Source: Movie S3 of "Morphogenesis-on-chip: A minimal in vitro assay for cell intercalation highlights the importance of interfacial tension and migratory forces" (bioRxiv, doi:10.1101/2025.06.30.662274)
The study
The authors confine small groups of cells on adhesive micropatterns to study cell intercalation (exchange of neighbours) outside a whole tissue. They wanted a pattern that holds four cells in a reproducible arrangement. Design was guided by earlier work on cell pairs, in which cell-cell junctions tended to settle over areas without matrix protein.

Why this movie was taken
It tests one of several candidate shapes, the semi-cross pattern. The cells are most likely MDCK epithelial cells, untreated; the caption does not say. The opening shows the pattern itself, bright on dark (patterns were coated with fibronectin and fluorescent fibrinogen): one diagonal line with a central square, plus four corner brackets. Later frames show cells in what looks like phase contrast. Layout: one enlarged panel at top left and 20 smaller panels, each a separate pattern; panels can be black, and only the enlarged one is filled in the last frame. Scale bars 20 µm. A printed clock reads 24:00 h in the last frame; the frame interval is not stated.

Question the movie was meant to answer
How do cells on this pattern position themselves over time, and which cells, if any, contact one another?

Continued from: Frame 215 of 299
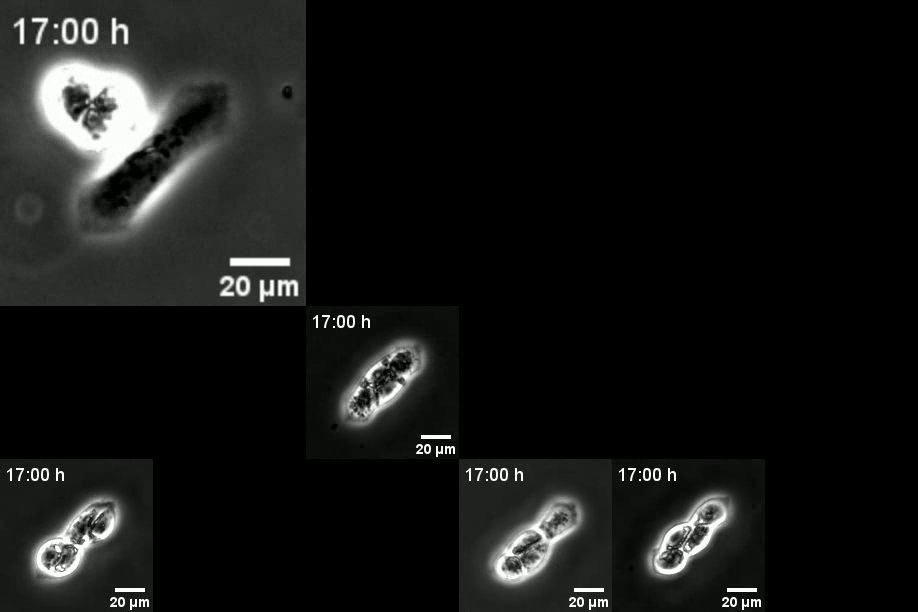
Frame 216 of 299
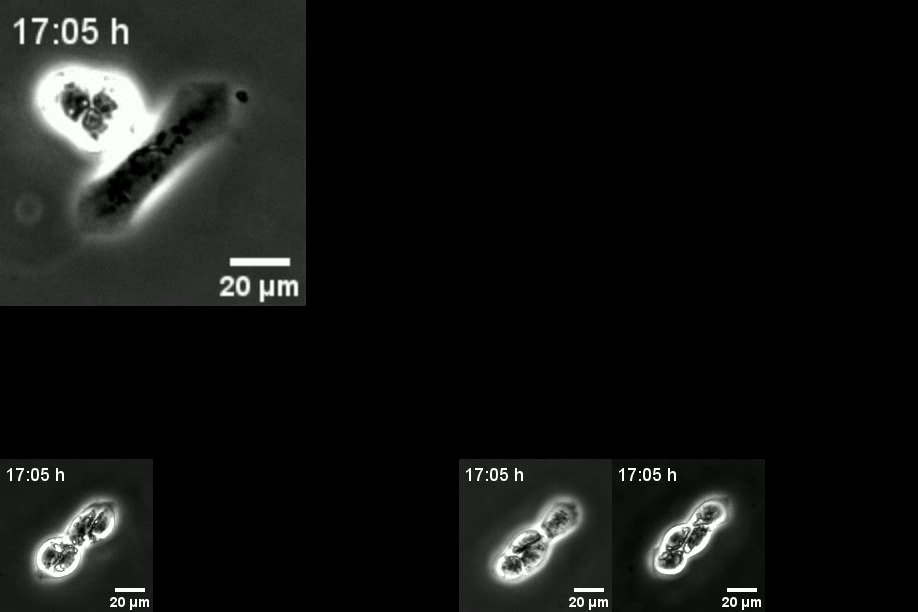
The bar-bound cells hold their contacts over these five minutes. The two-lobed group keeps its mid-bar waist, the flat end cell keeps its long-lived neck, and the four-body group keeps its oblique middle boundary. This again fits adhesion and tension being remodelled over tens of minutes.

On the enlarged island, the spread cell is probably still flattening against the matrix. One end has a broader, more angular clear margin, and the dark granules look less crowded along the cell. Actin-driven spreading into the bar-end bracket would do this, with intracellular transport shifting the granules.

The rounded body beside it now shows three dark compartments meeting at a Y-shaped boundary. What I called a pair may therefore be three cells, making four on this island, although overlap or a changing view could give the same pattern.

The even rod's record ends here, still compartmented along the bar, so its later contacts are unknown. Three small islands remain.

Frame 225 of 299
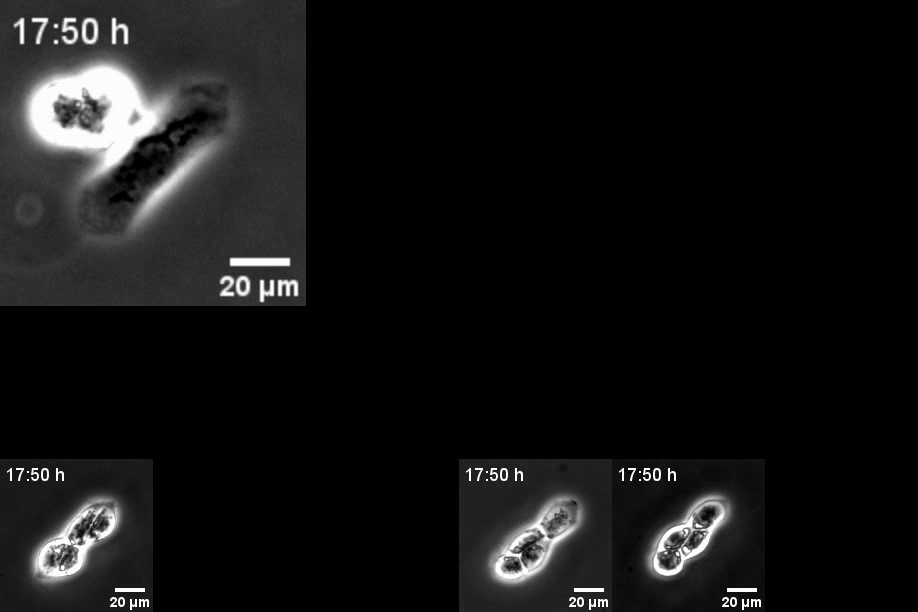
On the enlarged island, the spread cell keeps its grip on the diagonal while its contents gather toward mid-bar. Both ends become clear, thin margins, the one farther from the rounded body's contact most obviously by 17:50, and the dark granules form denser, streaked clusters between them. Lamellae probably hold the matrix at the bar ends while transport along the cytoskeleton draws organelles inward.

The rounded body reshapes without spreading. Its Y-shaped boundary is lost by about 17:30 and its outline becomes two-lobed, so the third cell I proposed there is uncertain again. A small dark gap becomes clearer where it meets the spread cell, perhaps because the attachment is narrowing to a bridge, though halo obscures the contact.

In the four-body group, the side-by-side middle cells separate the two end cells and no neighbours visibly swap. The rounded lobe of the two-lobed group regains a flatter, angular tip, probably by re-spreading, while its waist holds. The long-lived neck persists.

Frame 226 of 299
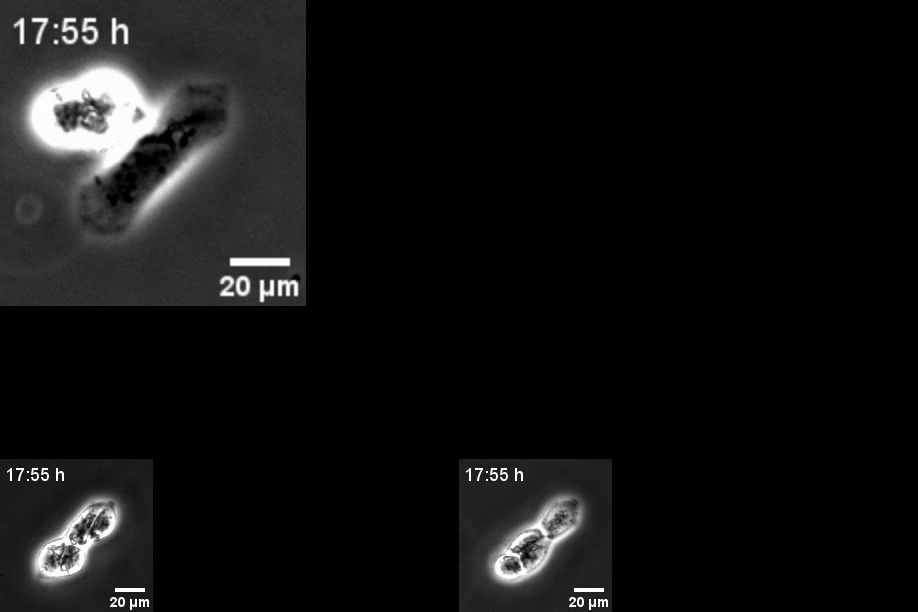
The bar-bound cells again hold their contacts over these five minutes. The waist still separates the two lobes of one group, and the narrow neck still joins the flat end cell to its fuller partners.

The four-body group's record ends with its two middle cells side by side and its end cells apart. I first suggested that the two cells advancing along the diagonal might meet and keep the other pair apart. This group held the reverse for more than two hours, perhaps because four cells sharing one bar crowd its middle rather than each taking a corner. Whether the end cells ever met later is unknown.

On the enlarged island, the spread cell keeps its outline, but its streaked granules break into more separate spots, some nearer one clear end. The inward gathering I described is therefore probably fluctuating organelle transport rather than steady collection. The rounded body's contents also shift, yet it stays unspread beside mid-bar. Only two small islands remain.

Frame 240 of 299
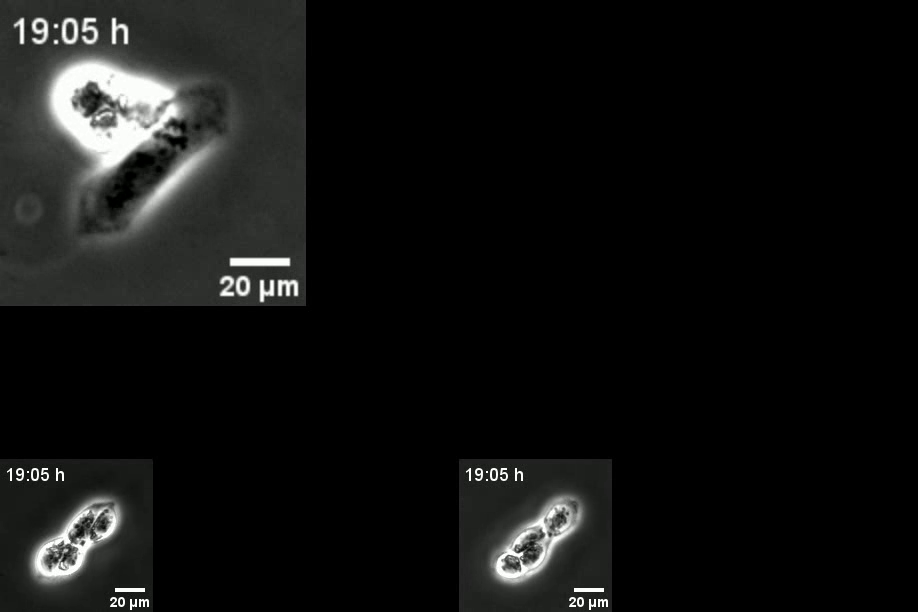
On the enlarged island, the rounded body is drawing itself against the spread cell, and their contact has broadened. From about 18:20 the small dark gap between them fills with paler, textured material. By 18:55 the two-lobed outline has become a teardrop, with its contents reaching toward the bar. I suggested this attachment was narrowing to a bridge; it now looks reinforced. Growing cell-cell adhesion could do this, or a protrusion may be reaching the fibronectin, but the halo hides which, and most of the body is still unspread. The spread cell stays along the diagonal; its end farther from the contact squares off by about 18:20, probably as its lamella fits the bar-end bracket.

In the two-lobed group, the waist holds while a boundary inside one lobe sharpens, supporting two cell pairs. The long-necked group's flat end cell becomes rounder and brighter-edged by 19:05, suggesting weaker grip or higher cortical tension, but its junction with the fuller partners persists. Neither group claims an isolated bracket.

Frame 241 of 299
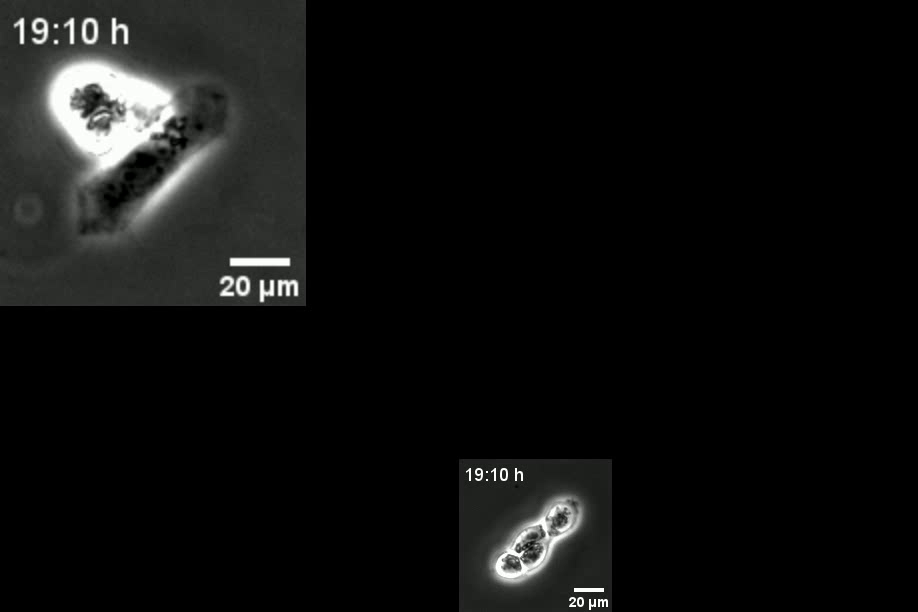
The remaining cells hold their contacts over these five minutes. On the enlarged island, the rounded body keeps its broad attachment to the spread cell and its teardrop shape, so the reinforced contact persists, though most of the body is still unspread. Inside the spread cell, dark granules separate into more distinct spots while the outline barely changes, again suggesting organelle movement within a stably gripping cell.

The two-lobed group's record ends at 19:05 with its mid-bar waist intact. The sharp boundary in one lobe runs obliquely to the bar, so its two cells lie partly side by side behind a thin, flat margin, probably a lamella holding the bar end. The waist therefore probably joins two pairs, but phase contrast does not resolve which cells touch across it.

In the last small island, the neck still joins the rounder end cell to its fuller partners. Only that group and the enlarged island can now be followed.

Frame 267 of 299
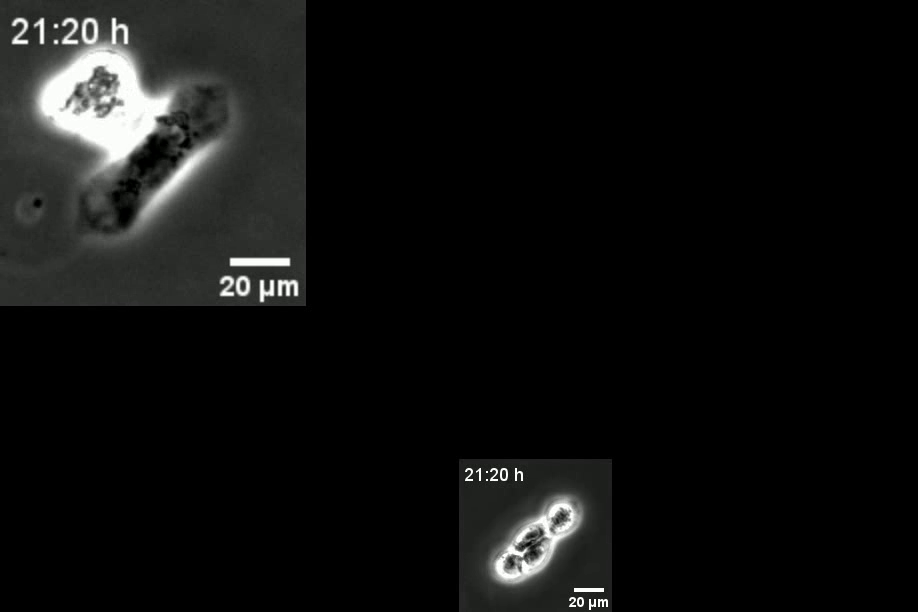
On the enlarged island, the rounded body pulls back from the spread cell without letting go. The broad contact of 19:10 narrows to a neck by about 19:55 and still does at 21:20, while the body turns and its outline passes from teardrop through three lobes to two. Cohesion probably holds the neck while cortical tension keeps the body round. A textured patch stays in the neck for most of these two hours, shrinking and growing, and nearly vanishes only at about 21:20. Part of the body therefore probably stays thinner there, reaching toward neighbour or matrix, even as the outline retracts.

The spread cell holds the bar with clear margins at both ends. Its granules gather beside the neck by 20:15, then disperse, again suggesting fluctuating transport.

In the last small island, the end cell loses its flat tip and becomes rounder between 21:00 and 21:20, through weaker grip, higher tension or possibly mitotic entry, yet its neck persists. A lengthwise boundary still divides the middle lobe, so the group probably keeps four cells, two of them side by side.

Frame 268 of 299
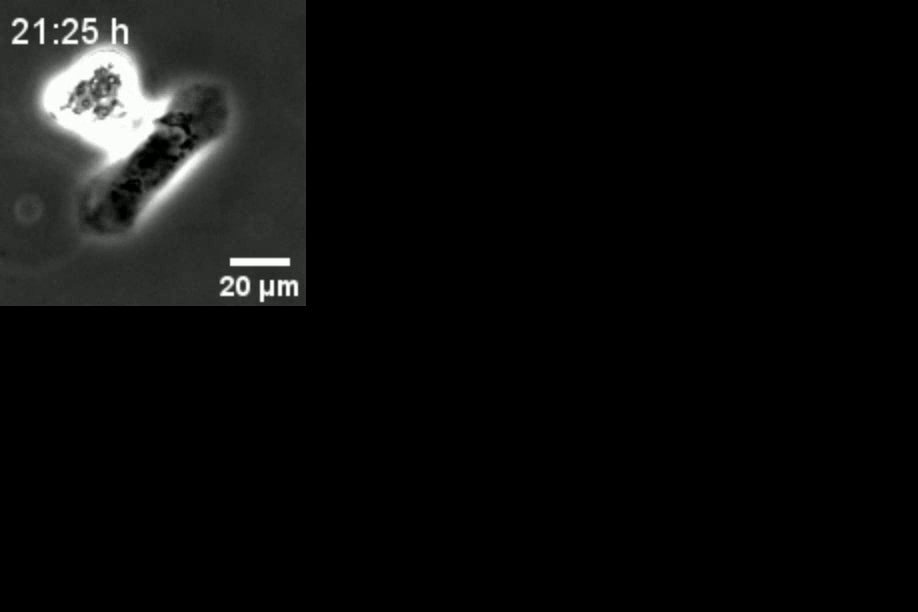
The enlarged island's cells hold their arrangement over these five minutes. The rounded body remains joined to the spread cell by the same neck, and the spread cell keeps its outline along the diagonal. Only its dark granules shift, some becoming more distinct near mid-bar, as expected from organelle transport inside a cell with stable grip.

The last small island's record ends at 21:20 with its neck intact. An end cell and the crosswise contact behind it can be followed back to the start, over 21 hours, even as that cell went from flat to round, so junctional adhesion probably outlasted large changes in grip and tension. Whether the late rounding led to division is unknown. The two middle cells end side by side along a lengthwise boundary, keeping the end cells apart, as in the earlier four-body group. This again suggests that cells share the bar rather than each taking a corner, although such groups are few. Only the enlarged island can now be followed.

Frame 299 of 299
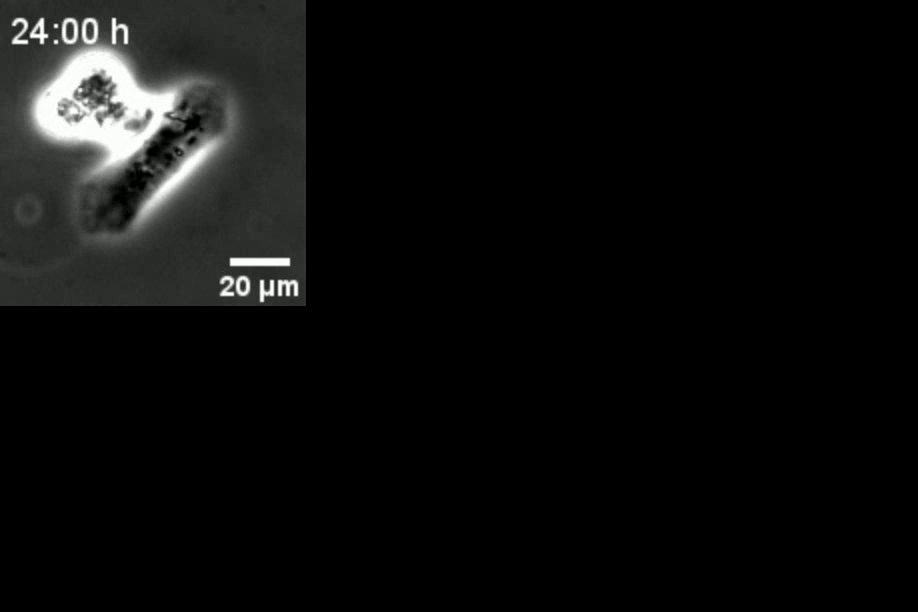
On the enlarged island, the rounded body stays joined to the spread cell, and part of it now stays thinner at the junction. A textured dark patch returns to the neck by about 21:35 and remains through 24:00, largest around 22:15 to 23:05, with the body's contents reaching toward it by 23:35. A partly flattened foot, gripping either the neighbour or the fibronectin, would explain it, but halo hides which. The rest stays round, perhaps because the spread cell already occupies the bar.

The spread cell holds the diagonal while its granules resolve into separate spots, some vesicle-like. One clear end becomes angular near 23:10, then rounds again, probably lamellar fluctuation.

The semi-cross thus ends with cells favouring continuous matrix and making contacts along or beside it. I saw no bar group claim an isolated bracket, so this shape does not reliably place one cell per corner.

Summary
Small epithelial groups, most likely MDCK, balance integrin grip on fibronectin against junctional adhesion and actomyosin tension. When the clock starts, 20 groups already lie along the diagonal, the only continuous track. On 17 islands both isolated brackets stay bare as long as they are filmed; on the other four, one bracket carries a rounded, unspread body. Over the next hours, waists and internal boundaries move, fade and return, usually over tens of minutes. Cells trade partners along the bar: in one group a middle cell moves from one end's cell to the other's (1:30 to 2:30), and in another a flank cell is drawn into line (by 10:35). Not all contacts are fleeting: in one group a crosswise contact behind an end cell is present from 0:00 until its record ends at 21:20.

The enlarged island differs. A rounded body sits over a bracket until about 14:20, gaining lobes after pale or blebbing phases near 0:40 and 10:00 that may be divisions. Then one cell reaches the bar and is a flat spindle by 16:05. The rounded remainder stays attached beside mid-bar to 24:00, its contact narrowing and broadening. Changes in grip and cortical tension probably drive these rearrangements, but neither was measured.

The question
Partly answered. Position is clear: cells favour the continuous diagonal, and no bar group claimed an isolated bracket (0:00 to 21:20; for example frames 125, 208 and 226). In the study's full-cross movie, by contrast, groups spread to all four corners. Contacts are end to end along the bar, with frequent side-by-side ones. Two arrangements recur in groups that seem to hold four cells: two side-by-side pairs meeting at a mid-bar waist (for example frames 65 and 216), and a side-by-side middle pair holding two end cells apart (for example frames 99, 226 and 267). Neither is shared by all groups, so the pattern does not reliably place one cell per corner. Cell numbers are uncertain in phase contrast, initial attachment was not filmed, and most records end early; only the enlarged, atypical island reaches 24:00 (frame 299).

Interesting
First, a cell spread within about 1.5 hours of reaching the bar, after some 14 hours in a rounded cluster over a bracket. That bracket offers about 140 µm² of matrix, against about 650 µm² for the diagonal, and its coating was weak; but clusters on better-coated brackets also stayed round. Matrix area, rather than ill health, may limit spreading, and a bare gap of about 17 µm may be too wide to cross; other cells bridge gaps of several micrometres (PMC7511357). Moderately sure, with spreading seen on one island. Test: vary bracket area and gap width, with paxillin and matrix imaged together.

Second, some waists persist near mid-bar, where the central square makes matrix widest, although earlier cell pairs favoured matrix-free gaps. One lasted from about 8:00 to 19:05. Opposing end grips may hold the contact there, or packing of two side-by-side pairs may. The position is clear in a few groups; the cause is a guess. Test: vary the square's size or cut a gap, with E-cadherin and membrane labels.

Third, the 21-hour contact outlasted its end cell's change from flat to round, while cells behind it rearranged. Junctions may tolerate large changes in grip and tension. Persistence is fairly sure; the mechanism is not, and mitotic rounding remains possible. Test: label chromatin and E-cadherin, then ablate the junction or inhibit myosin locally.

